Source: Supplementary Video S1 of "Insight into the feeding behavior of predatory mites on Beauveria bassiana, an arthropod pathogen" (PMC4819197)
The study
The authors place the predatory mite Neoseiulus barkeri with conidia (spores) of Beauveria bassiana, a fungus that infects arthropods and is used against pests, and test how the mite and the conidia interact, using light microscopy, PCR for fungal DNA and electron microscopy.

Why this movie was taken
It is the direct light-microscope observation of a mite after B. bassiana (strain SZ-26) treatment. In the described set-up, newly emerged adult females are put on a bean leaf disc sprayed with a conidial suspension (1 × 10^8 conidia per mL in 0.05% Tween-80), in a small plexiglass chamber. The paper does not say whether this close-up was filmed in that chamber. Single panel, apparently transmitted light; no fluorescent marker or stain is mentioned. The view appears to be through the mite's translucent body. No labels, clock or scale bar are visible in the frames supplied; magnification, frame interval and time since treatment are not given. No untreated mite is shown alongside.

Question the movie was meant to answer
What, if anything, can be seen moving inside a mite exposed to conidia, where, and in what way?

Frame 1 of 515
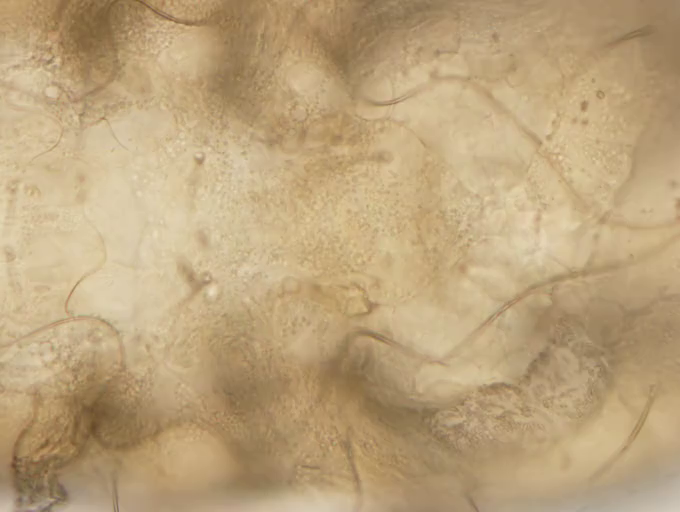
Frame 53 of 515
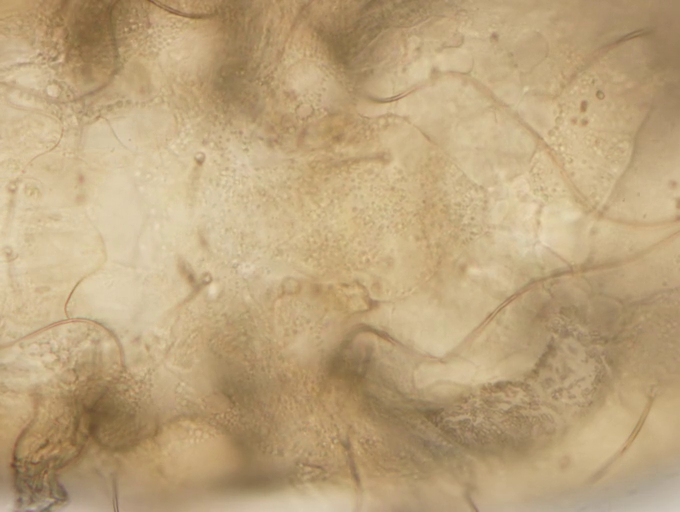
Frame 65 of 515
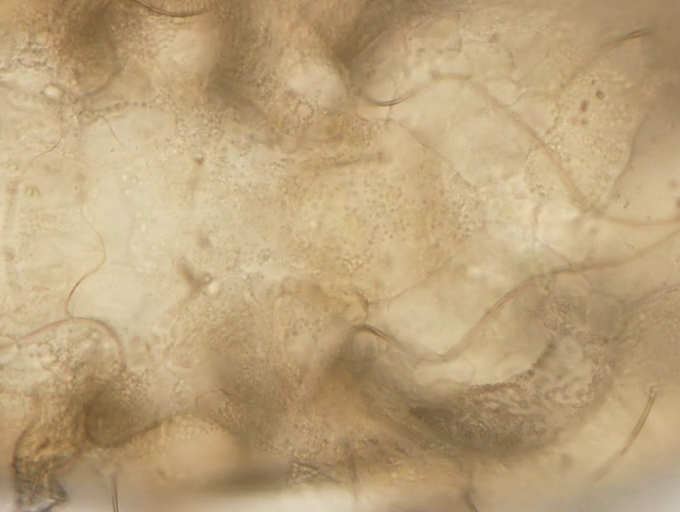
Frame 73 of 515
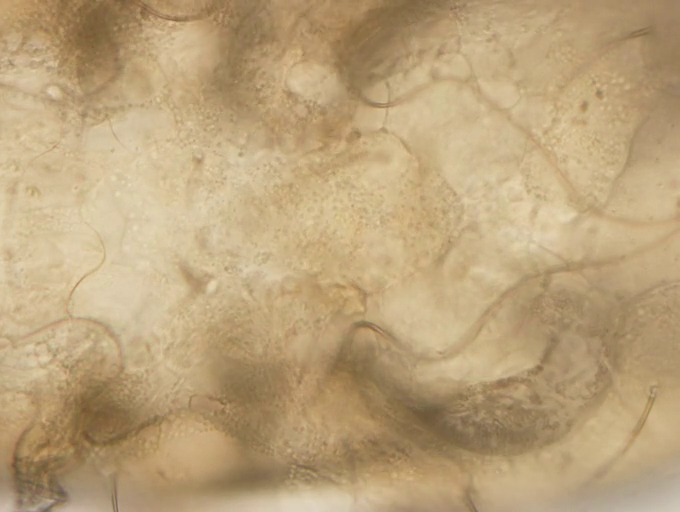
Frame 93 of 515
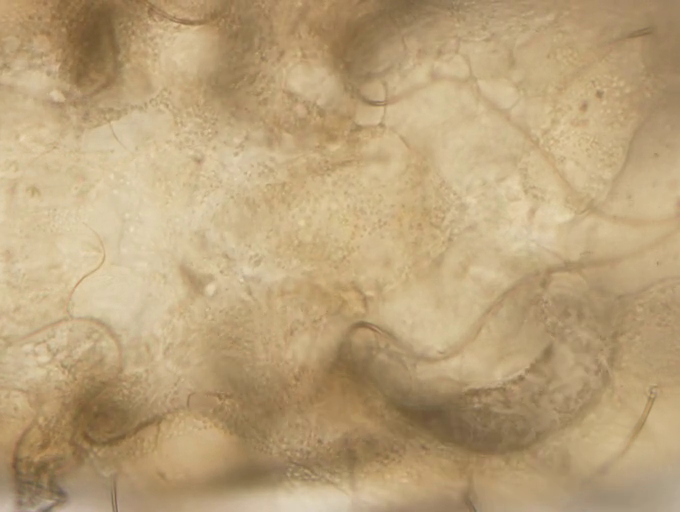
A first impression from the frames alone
The contents keep their pattern through squeezes, so many grains may belong to the wall cells and not to loose contents. Seen: the pale feathery folds and grain pattern of frames 1-30 look much alike again at about 206-338, after the squeeze near 162. After the deep pinch at 441-463, the pattern by about 485-493 resembles that before it. Loose particles pushed through a pinched lumen should be rearranged. Inference: either the material is a stiff, elastic paste, or many grains lie inside epithelial cells of the sac wall. This bears on the question, because moving grains need not be free conidia carried in the lumen. The match was judged by eye, with focus drift.

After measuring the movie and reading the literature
Mite gut grains spring back after two squeezes
In one living mite put with fungal spores, a grainy, pulsating sac is squeezed twice and almost pinched in two, yet most of its grain pattern comes back in place, so most of the grains seen moving are held together or held in the wall and are not loose swallowed spores.

The test that would settle where the grains lie, sections of this sac or a comparison with an untreated mite, cannot be run from this movie. What can be tested is whether the grain pattern survives squeezing, and for most of it the answer is yes.

The sac, probably a midgut caecum, is squeezed twice. Patches matched to frame 1 fall to chance at frame 162 and are back at 0.82 by frame 206. On a strict grid, 104 of 155 patches return with a shared displacement. In the second squeeze, at 441-463, a pale cleft lined by two dark borders crosses the grainy region. Afterwards 131 of 156 patches have returned, including four of five at the neck with a match of 0.86 or more. At frame 456 the same test fails, so it can tell a changed pattern from a kept one. Of 54 reliable tracks through the pinch, 53 stay on their own side, although the patches travel nearly 30 pixels on the way.

Some measurements go the other way. A sixth to a third of patches did not return by the strict test. Six of the 54 reliable tracks ended on the wrong texture, four close to the neck, and 41 of 95 tracks were unreliable. The first squeeze could not be tracked from frame 1. The sac reshapes near 353-375, and after it a direct match to frame 1 is near chance, although 80 of 84 tracks followed it as continuous deformation. A slip test found little in quiet stretches but is imperfect. A few free grains may therefore exist.

Seen: cohesion. Inferred: the grains belong to the lining. The paper's electron micrographs agree, with tissue full of dark bodies in starved and fed mites and only a sparse cluster in the clear space. An elastic paste remains the chief rival, since luminal granules are known in another predatory mite.

Spider mites give the nearest published contrast: their digestive cells float and move between caeca. The source paper uses the video only to state that conidia enter the midgut, and neither of its two figures addresses motion. Its PCR and sections are separate evidence for feeding and are not challenged. The narrow point, from one mite, is that most grain motion in this sac is not evidence of loose conidia.

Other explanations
1. Cohesive elastic paste in the lumen: about 0.22. For: would also keep its pattern; granular luminal material is known in a predatory mite; the neck is where 4 of the 6 mis-ended tracks lie. Against: the cleft appears to cut through in the focal plane and 4 of 5 neck patches rejoin at 0.86 or more. The cut may be incomplete out of focus.
2. Malpighian tubule or other organ with bound granules: about 0.08. For: phytoseiid tubules run along both flanks. Against: the sac is broad and lobed. Not tested.
3. Loose conidia or debris forming most of the pattern: about 0.03. Against: counts above. A minority of loose grains is not excluded: the slip test misses some synthetic grains and flags 6-37 patches in fast-moving pairs.
4. Artefact (repeated frames, static overlay, focus): under 0.02. No splices; grains move while most outside landmarks stay within 3 px, one weak match near the sac reads 12 px. Focus and shape change probably explain part of the lost matches.

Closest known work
Nearest: PMC6142783 (opened; Tetranychus urticae). Same: gut is moved by muscle, and vesicle-filled digestive cells are visible. Differs: there the digestive cells detach, float and move between caeca, whereas here the pattern stays in place. What is left as new: measured recovery of the grain pattern through two squeezes in one living phytoseiid.
PMC5602048 (opened; Pergamasus longicornis): sections showing granular, globular and refractive material in the lumen, no live motion; keeps the paste rival open.
PMC7359143 (opened; three phytoseiids): fungal cells in the caeca of 10% of T. swirskii (n=20), tubules along the flanks; still images.
Abstracts only, not opened: PMC3891770 and PMC4495565 (same mite and fungus strain, bioassay and life table); PMC5486845 (Malpighian crystals).
Nothing tracking gut texture in a living phytoseiid appeared; older non-open acarology was not searchable.

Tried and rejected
Repeated or spliced frames. Static overlay. Chance similarity (nulls). Rejected as too strong: one identical pattern from 1 to 515; no free grains at all; every track keeps its place (6 of 54 did not, 1 changed side). Continuous tracking over 1-206 failed, and the script stopped there; shorter intervals were then run.

